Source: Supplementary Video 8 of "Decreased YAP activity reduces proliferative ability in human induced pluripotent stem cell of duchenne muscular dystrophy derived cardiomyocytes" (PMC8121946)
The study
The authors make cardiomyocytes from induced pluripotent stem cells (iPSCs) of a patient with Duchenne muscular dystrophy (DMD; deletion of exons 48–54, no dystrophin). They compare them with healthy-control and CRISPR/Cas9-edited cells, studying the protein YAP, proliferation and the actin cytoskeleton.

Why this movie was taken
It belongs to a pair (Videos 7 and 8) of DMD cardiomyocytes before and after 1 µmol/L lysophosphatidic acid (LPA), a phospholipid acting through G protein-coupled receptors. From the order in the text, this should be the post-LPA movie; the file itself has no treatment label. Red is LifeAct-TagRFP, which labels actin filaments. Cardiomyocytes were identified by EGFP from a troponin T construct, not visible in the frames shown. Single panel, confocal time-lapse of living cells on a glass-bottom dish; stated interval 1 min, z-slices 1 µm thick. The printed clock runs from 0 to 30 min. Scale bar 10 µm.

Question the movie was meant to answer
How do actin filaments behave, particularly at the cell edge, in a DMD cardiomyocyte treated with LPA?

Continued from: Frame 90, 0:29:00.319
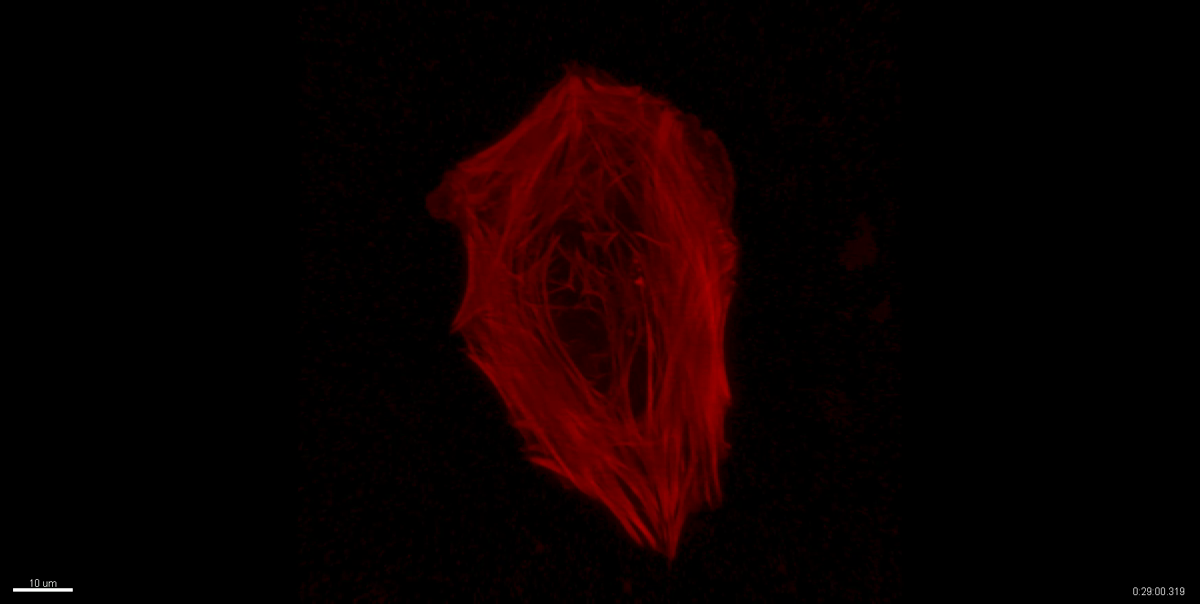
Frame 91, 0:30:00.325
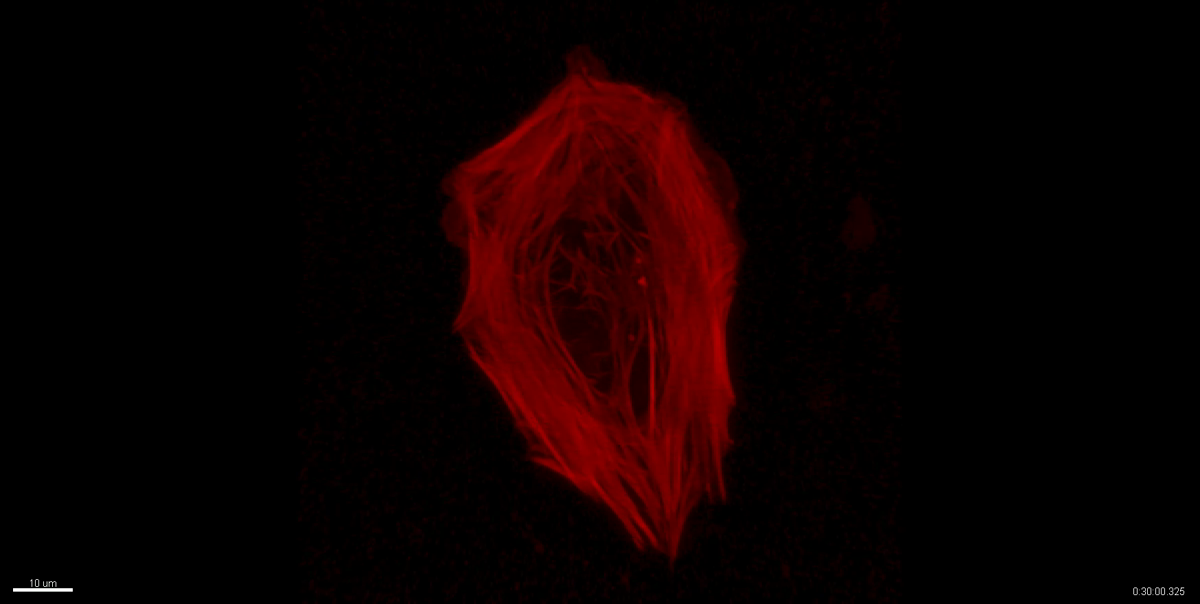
The cell almost certainly does nothing new here: the image stamped 30 min matches the first time point rather than a further minute. The two rounded shoulder lobes, the tall rounded sheet at the blunt tip and the narrow opposite fringe all return at once to their outlines at the start, a jump of about 2–3 µm at the edge. Material outside the cell, which had drifted steadily by about 3 µm, also returns to its starting position, and the sideways drift of the cell is undone. LifeAct regains the brightness lost over the recording, including in the straight cable and the smaller punctum. No cell process would reset its surroundings and reverse bleaching together, and the presumed pre-treatment movie of this cell makes the same jump at its last clock time.

The lobes in this image are therefore not new blebs or ruffles, and the stronger cable is not a sign of higher tension. The last reliable state is that at 29 min: a fixed, anchored stress-fibre frame, an extended lobe above the concave arc, a broad opposite fringe and a shortened sheet at the blunt tip.

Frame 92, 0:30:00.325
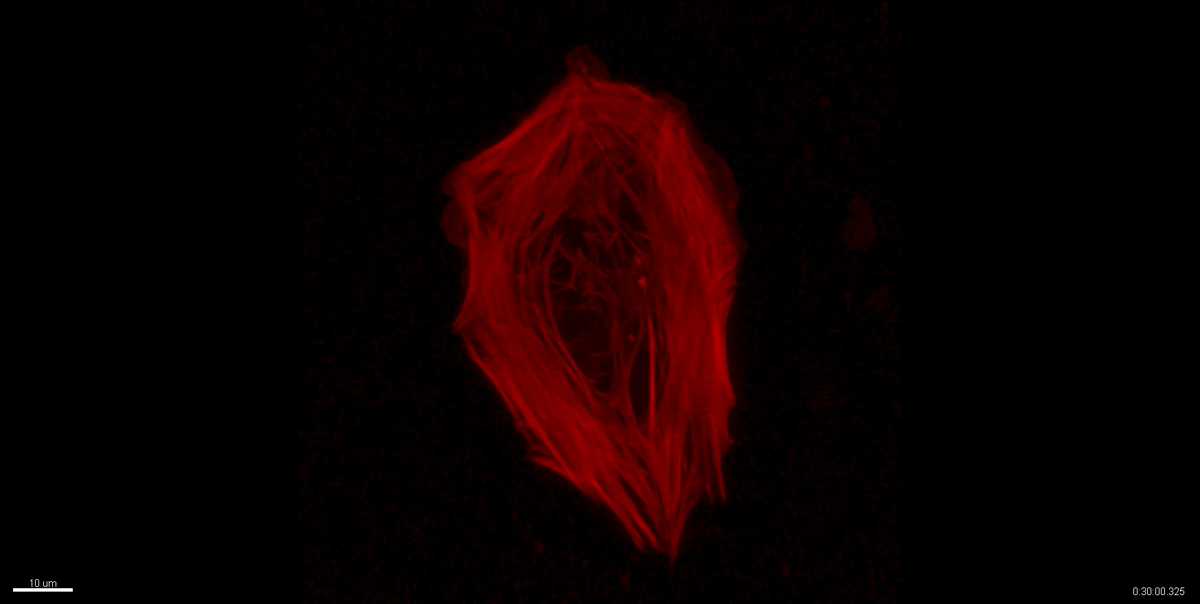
The cell shows no new behaviour here. The clock still reads 30:00, and every bundle, punctum and lobe is in the same place, so this is the same image held. Because that image repeats the starting state, its rounded lobes say nothing about blebs or ruffles late in the recording.

Up to 29 min, the best-supported picture is of a dystrophin-deficient cell that keeps a dense, anchored stress-fibre frame while thin actin at its edge remodels slowly and locally. One shoulder sheet pushed out above the concave arc and the opposite fringe broadened by about 2 µm, while the sheet at the blunt tip withdrew by about 2.5 µm. LifeAct showed no net spreading, contraction or clear new stress fibre. LPA could have helped set up this state before imaging began, but this recording alone cannot test that.

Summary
Without dystrophin, this cardiomyocyte probably anchors actin through other links, such as integrin adhesions and perhaps utrophin. LifeAct shows flank bundles resembling stress fibres that converge on spikes at the tapered end. From 0 to 29 min these bundles, the concave arc and the side corner stay nearly fixed, so myosin pull and anchorage are probably balanced. The thin edge remodels locally. At the shoulder above the arc, two lobes merge by about 4 min, push out about 1.5 µm from 10 to 14, pause, then advance about 1.4 µm from 18 to 22 before stalling. The opposite fringe broadens by about 2 µm, mostly by 22 min. The rounded sheet at the blunt tip becomes ragged and withdraws by about 2.5 µm, mainly from 6 to 22 min. Total cell area changes by about 1%. The straight central cable loses about a quarter of its LifeAct contrast, more than the flank bundles do. Early sharpening of the mesh comes largely from the video.

The image at 30 min is almost certainly the first time point shown again: edge, brightness, cell position and outside material all reset together, as they also do at the end of Video 7.

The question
Partly. After presumed LPA treatment, edge bundles hold their positions, while thin, weakly labelled sheets grow at two shoulders and withdraw at the blunt tip. Frames 0, 10, 14 and 22 min show the lobe merging and extending; 0 and 22 show the opposite fringe broadening; 0 and 29 show the blunt tip shortening. No thick bundle enters the lobe. Video 7 appears to show this same cell earlier, as its outline and central mesh match and its last minutes resemble this start best. There, thin spikes project from the blunt end and its shoulder, some bending; here, rounded sheets replace them. That switch is the best candidate for an LPA effect, but elapsed time, missing treatment labels and a single cell leave it unproven.

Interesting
First, the sheets at the shoulders grow while the one at the blunt tip shrinks. They might compete for actin monomers or membrane. My confidence is good for the movements and low for a link. Test by locally activating Rac at one site and measuring the others, across many cells.

Second, spikes appear to give way to sheets between the two movies. In fibroblasts, loss of Rac removes lamellipodia but leaves filopodia (PMC3817791), so Rac and Arp2/3 may matter here beside RhoA. My confidence is good for the difference and low for the cause. Test with LPA or vehicle added during imaging, with Rac, Arp2/3 or ROCK inhibition, in DMD and edited cells.

Third, a bright punctum stays at the end of the straight cable for 29 min while the cable dims and a smaller punctum fades by half. The cable could be thinning, or the focus drifting. My confidence is high for persistence, moderate for dimming and low for cause. Test with full z-stacks, alpha-actinin and adhesion markers, and laser cutting of the cable.

